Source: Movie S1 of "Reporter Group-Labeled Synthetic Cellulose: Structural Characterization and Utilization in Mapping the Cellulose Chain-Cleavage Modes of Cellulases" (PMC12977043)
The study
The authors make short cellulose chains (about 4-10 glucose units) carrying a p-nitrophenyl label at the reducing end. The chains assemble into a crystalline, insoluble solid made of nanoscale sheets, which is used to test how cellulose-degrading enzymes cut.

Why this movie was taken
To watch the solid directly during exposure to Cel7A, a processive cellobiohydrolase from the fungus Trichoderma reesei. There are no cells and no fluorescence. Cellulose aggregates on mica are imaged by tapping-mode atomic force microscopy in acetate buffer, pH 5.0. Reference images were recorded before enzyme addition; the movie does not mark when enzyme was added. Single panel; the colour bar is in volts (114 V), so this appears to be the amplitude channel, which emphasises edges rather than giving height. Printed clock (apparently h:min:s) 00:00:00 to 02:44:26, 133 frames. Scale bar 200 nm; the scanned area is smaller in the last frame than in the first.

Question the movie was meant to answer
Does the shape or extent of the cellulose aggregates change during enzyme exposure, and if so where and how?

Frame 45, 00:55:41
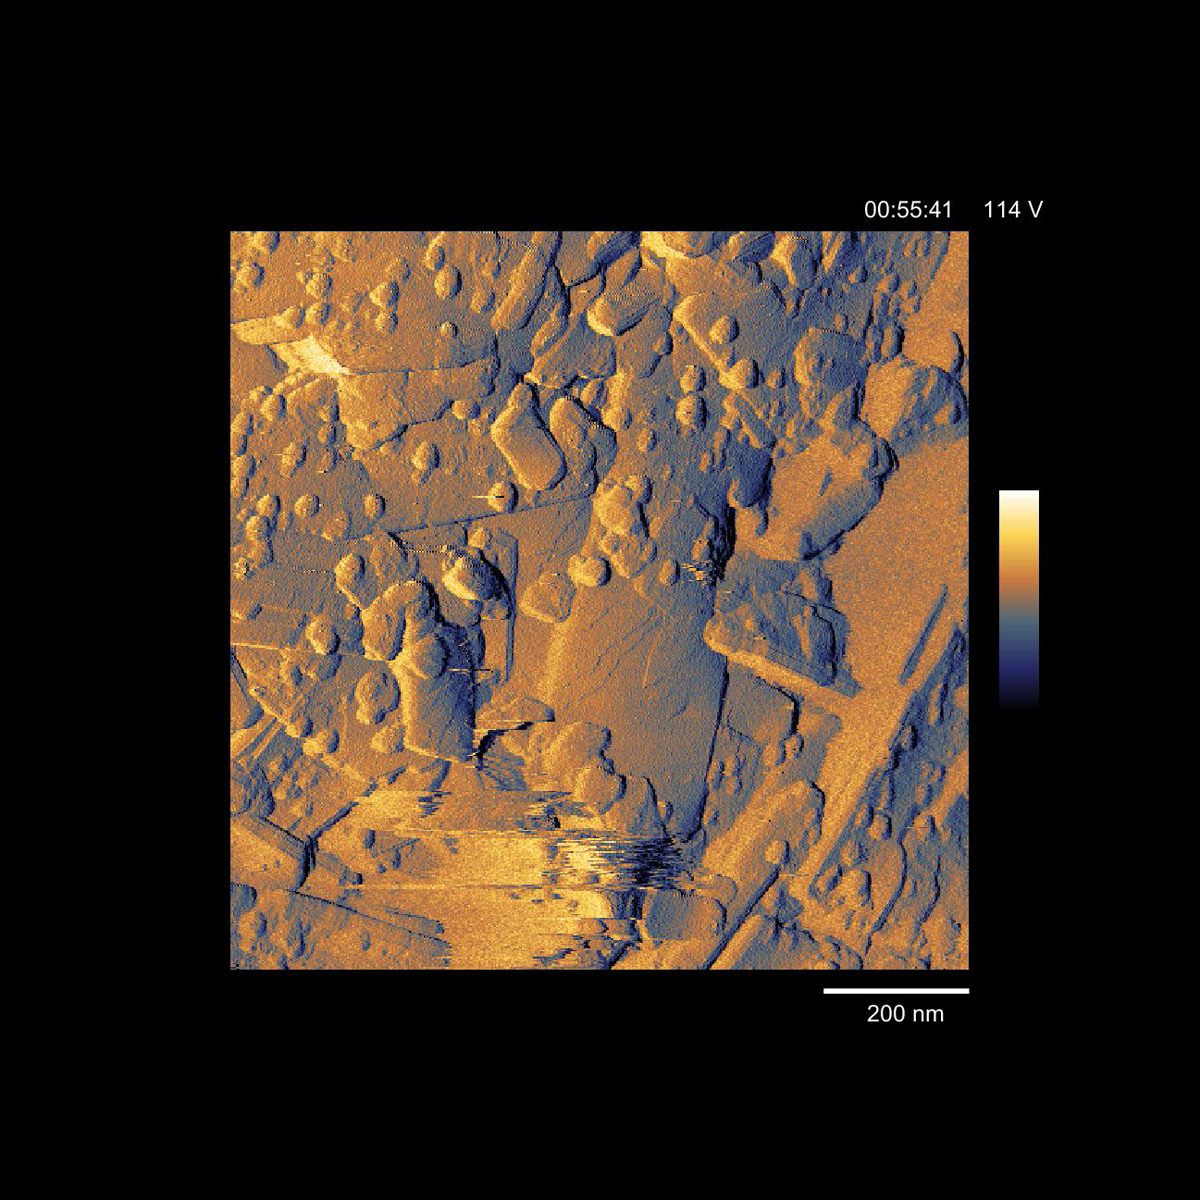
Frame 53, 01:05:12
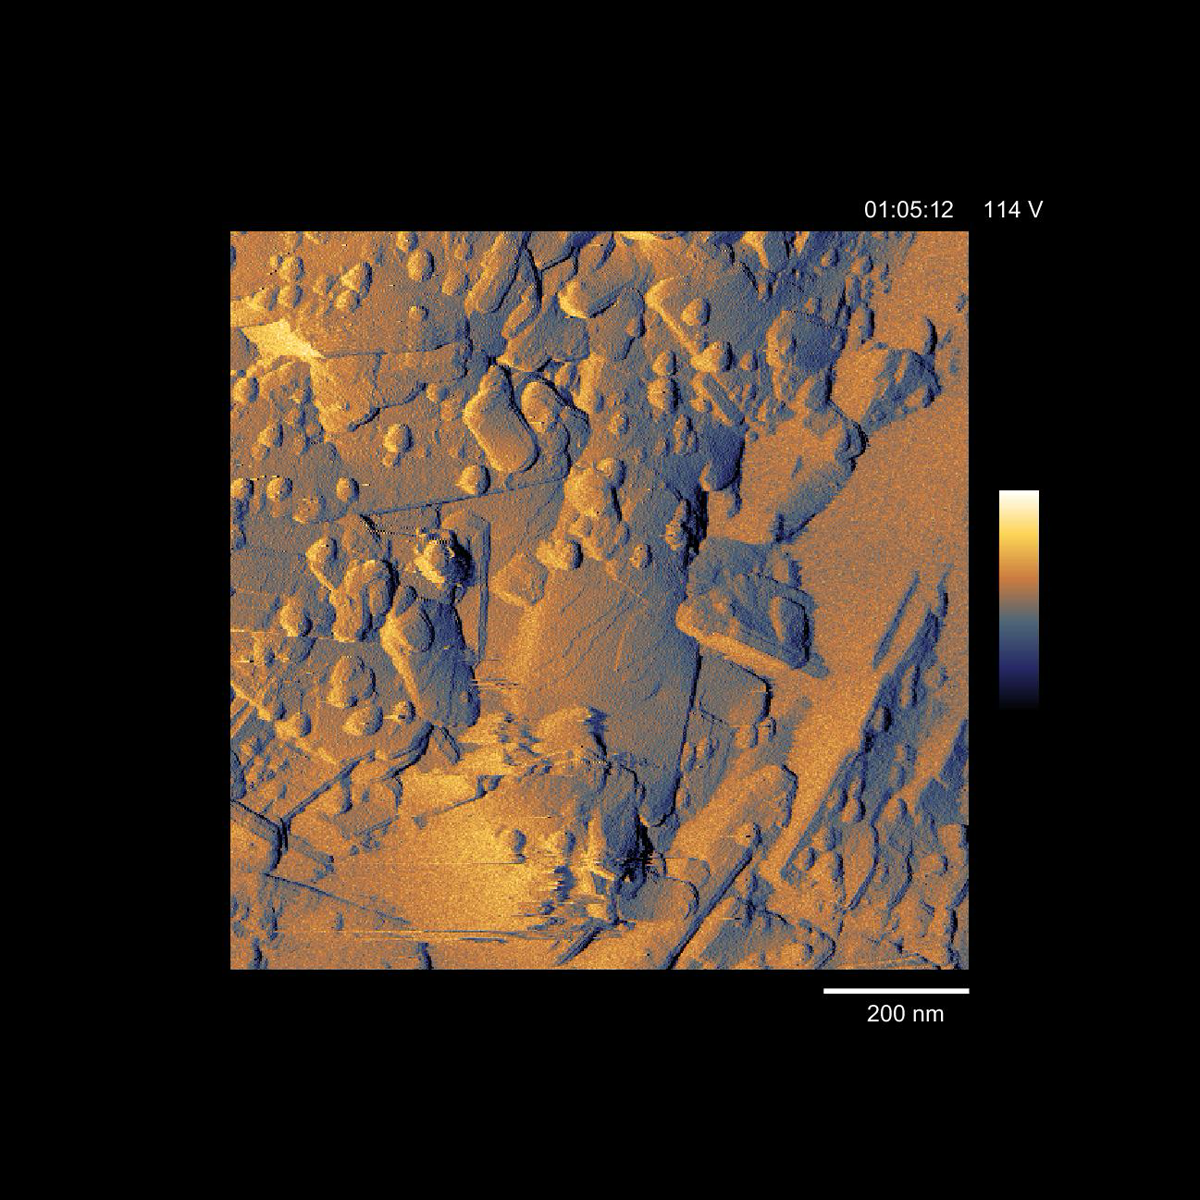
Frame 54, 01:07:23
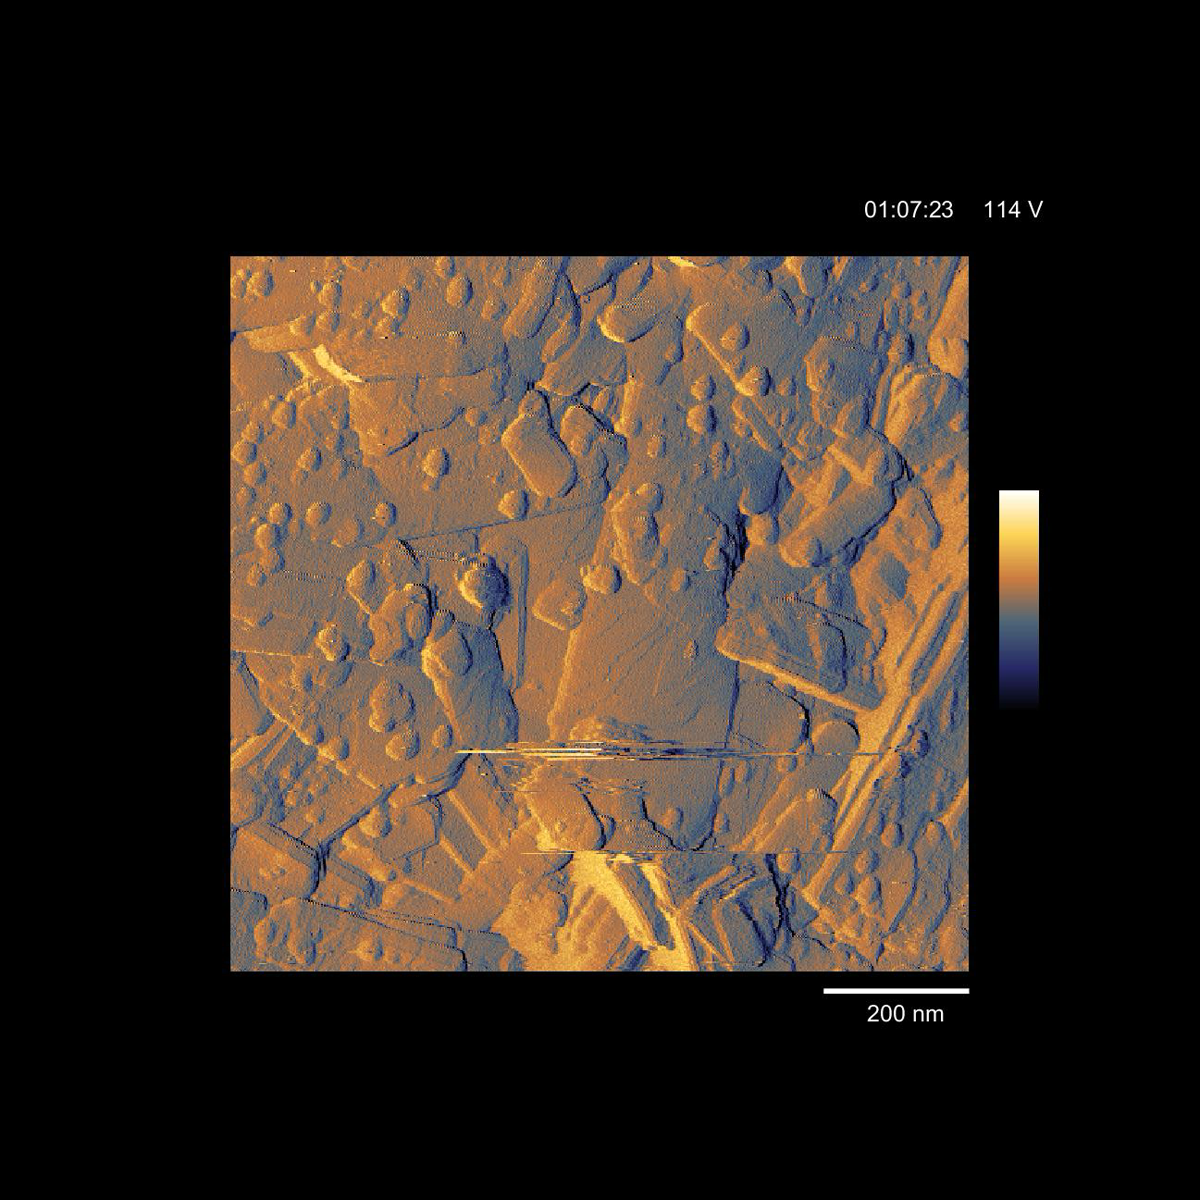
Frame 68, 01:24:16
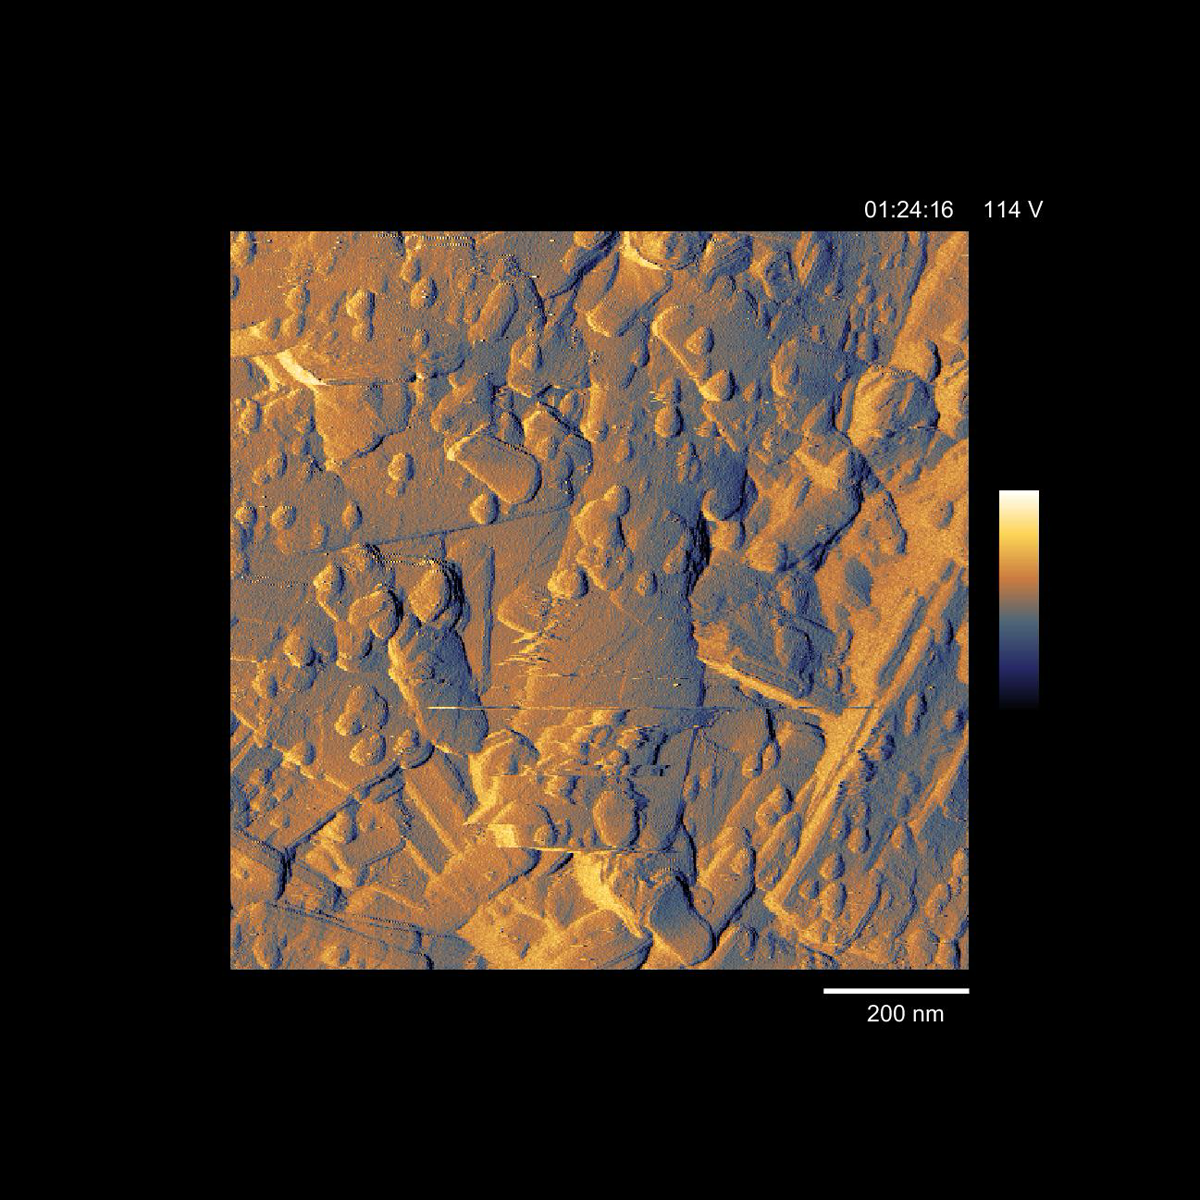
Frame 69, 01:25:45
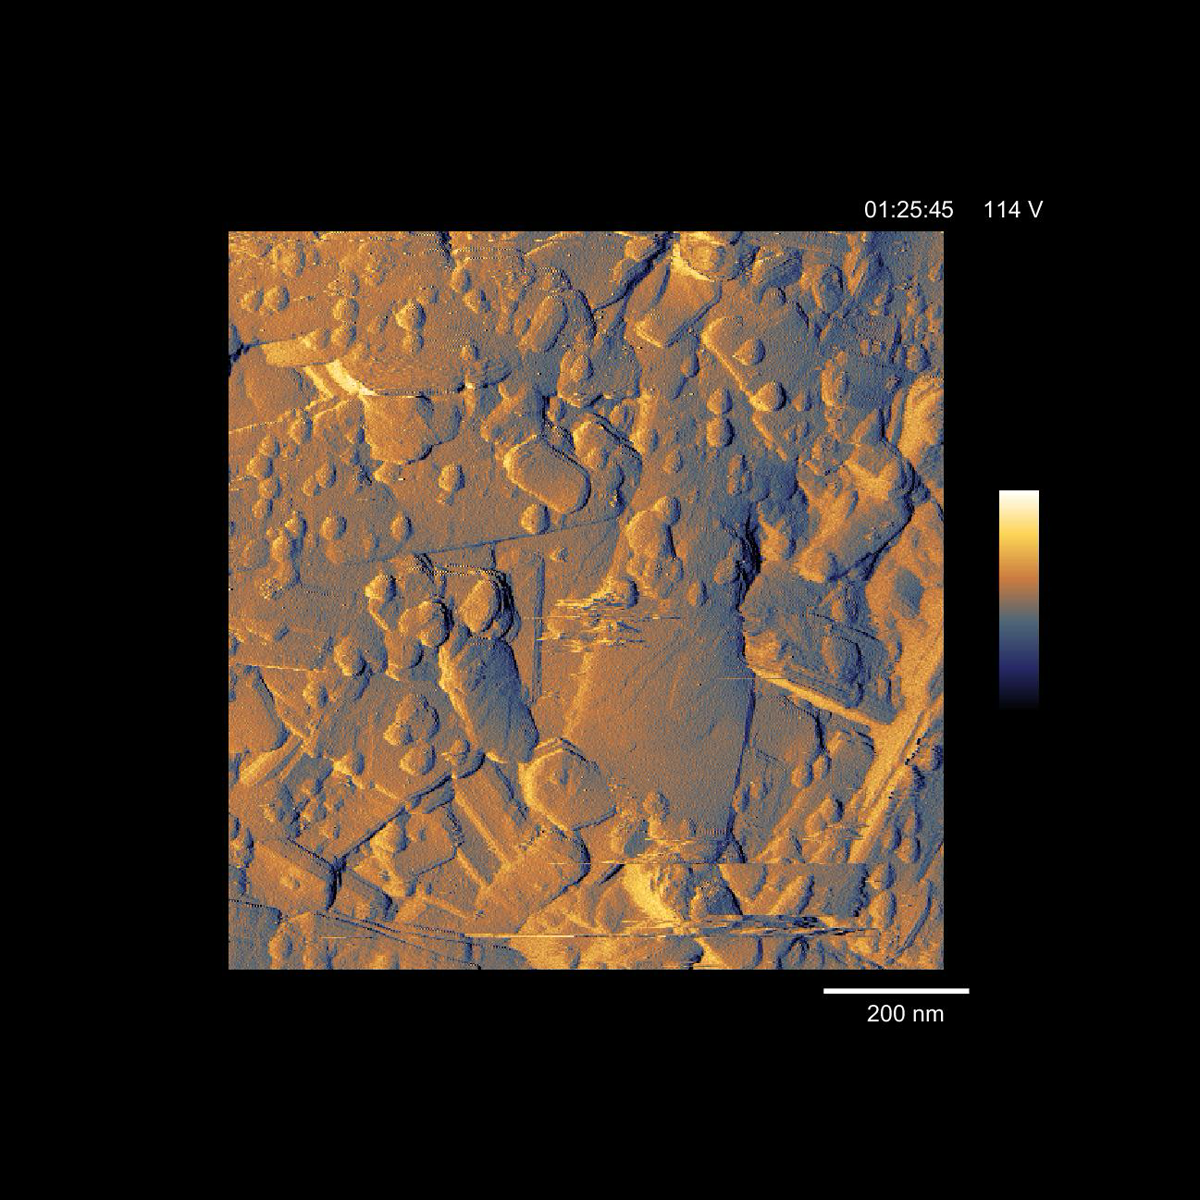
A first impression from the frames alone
A pause in the printed clock comes just before the first gradual shrinkage. Scans are normally about 71 s apart, but the clock takes 131 s from 1:05:12 to 1:07:23. The same step has a view shift, changed contrast and a newly resolved outer slope. Within about 3-5 min the rod and shelf, stable for an hour, begin to lose their ends. The operator may have stopped here to inject enzyme or retune the tip. Other pauses are about 2 min extra between frames 1 and 4 (probably frames 1 to 2) and about 1 min extra between 2:10:09 and 2:15:52, so the pause at 1:05 is only one candidate for enzyme addition. This could date an event the movie leaves unmarked.

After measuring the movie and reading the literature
Cellulose erosion starts just after a recording pause
Two of three cellulose sheets followed closely kept their edges for nearly an hour and began to recede about four minutes after an unexplained two-minute pause in the recording, but microscope settings changed at the same moment, so whether enzyme was added then is untested.

The movie shows crystalline cellulose sheets that Cel7A should erode, but does not say when enzyme arrived. The first reader proposed a clock pause at 1:05:12-1:07:23, because shrinkage starts soon afterwards. No log, file header or enzyme-free control is available, so the cause is untested. A field-wide test came out against a general onset: the fraction of changed tiles was 0.01-0.10 before the pause, 0.01-0.08 just after, and rose clearly only after about frame 80.

The pause is real: 131 s against a normal 71 s. It is one of 13 long steps and the third longest. Contrast drops by about a fifth, the right slope becomes better resolved, and the view shifts; a second, 86 s step two frames later brings another shift and restores contrast. The instrument was evidently adjusted over frames 53-56.

Two of three features followed closely then recede. The shelf keeps its right edge from frame 10 to 55, then loses about 79 nm by frame 62. A short bar is unchanged in its visible part to frame 56, breaks at 57-58 and shortens from its upper end until gone by 75. Frames 54-55 show the new contrast with old outlines, so this is not a display effect. The third, a larger rod, turns and keeps its length to frame 86. One nearby particle stayed to about frame 75; another vanished abruptly before the pause. These features were chosen because they change later; I did not survey every edge.

Movie S2, cut from this movie to show directional degradation, supports the order: 18 of 18 sampled frames match frame 56 or later. But only 1 of its 5 runs starts at the pause; the others start 20 or more frames later. Its printed clocks are not the original times.

Methods say reference images came first. Against that, the caption presents the whole clip as Cel7A acting, the longest pause is at the first frame, and Movie S3 resets its clock while this one does not. An onset would fall within 5 min after a step above 100 s by chance about 15% of the time. A retune that made the tip press harder would also fit, and the rod's turn hints at pushing. I put enzyme addition at this pause at about 50%, earlier enzyme with delay at 25%, retuning alone at 20%.

Edge-first erosion is the paper's own finding. What is left as new is only its timing in this recording, which the instrument log would settle.

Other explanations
(1) Enzyme present earlier (before frame 1 or added in the 192 s step 1-2), slow to mix or reach edges; about 25%. FOR: caption, longest gap, no clock reset, no field-wide step, and change that builds slowly to frame 85. AGAINST: two separate edges start within about 2 frames of each other after 45-55 quiet minutes, right after the stop. (2) Tip, setpoint or drive adjustment only, the tip then abrading or freeing sheets, with or without enzyme already present; about 20%. FOR: contrast and slope tracking changed over frames 53-56; the rod turned at 57-59, as tip pushing would do; the authors say the tip displaces sheets. AGAINST: the bar shortens from one end over about 20 min while its other end and one nearby particle stay put. No control excludes it. (3) Chance coincidence of an unrelated onset with a pause of other cause: part of rival 1. (4) Visibility artefact: under 3%, since frames 54-55 have the new contrast and the old outlines.

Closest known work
Nearest: PMC12977043 (opened, source), same movie; reports edge-first directional degradation. Left as new: only the timing of the first retraction relative to the pause and settings change. PMC13010264 (passages opened): time-lapse AFM of bacterial cellulose fibres under cellulases and cellulosome, about 1.5 h, one scan per 5-10 min; surface ablation, different substrate. PMC5638905 (passages opened): real-time AFM of single CBH I molecules on cellulose nanocrystals. PMC4828794 and PMC5815216 (abstracts only): real-time AFM of cellulase on other cellulose.

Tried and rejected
First two clock montages cropped wrongly. Whole-frame registration failed on a library argument; local template tracking replaced it. First S2 matching runs failed, printing nothing or blowing up on black margins; noise-filled margins fixed it. First S3 clock read failed, repeated in a check. Bar kymograph dominated by margins. A field-wide step in change was looked for and not found. Drift was not used to detect injection because the authors shifted and cropped frames. No systematic survey of all edges before the pause was made.

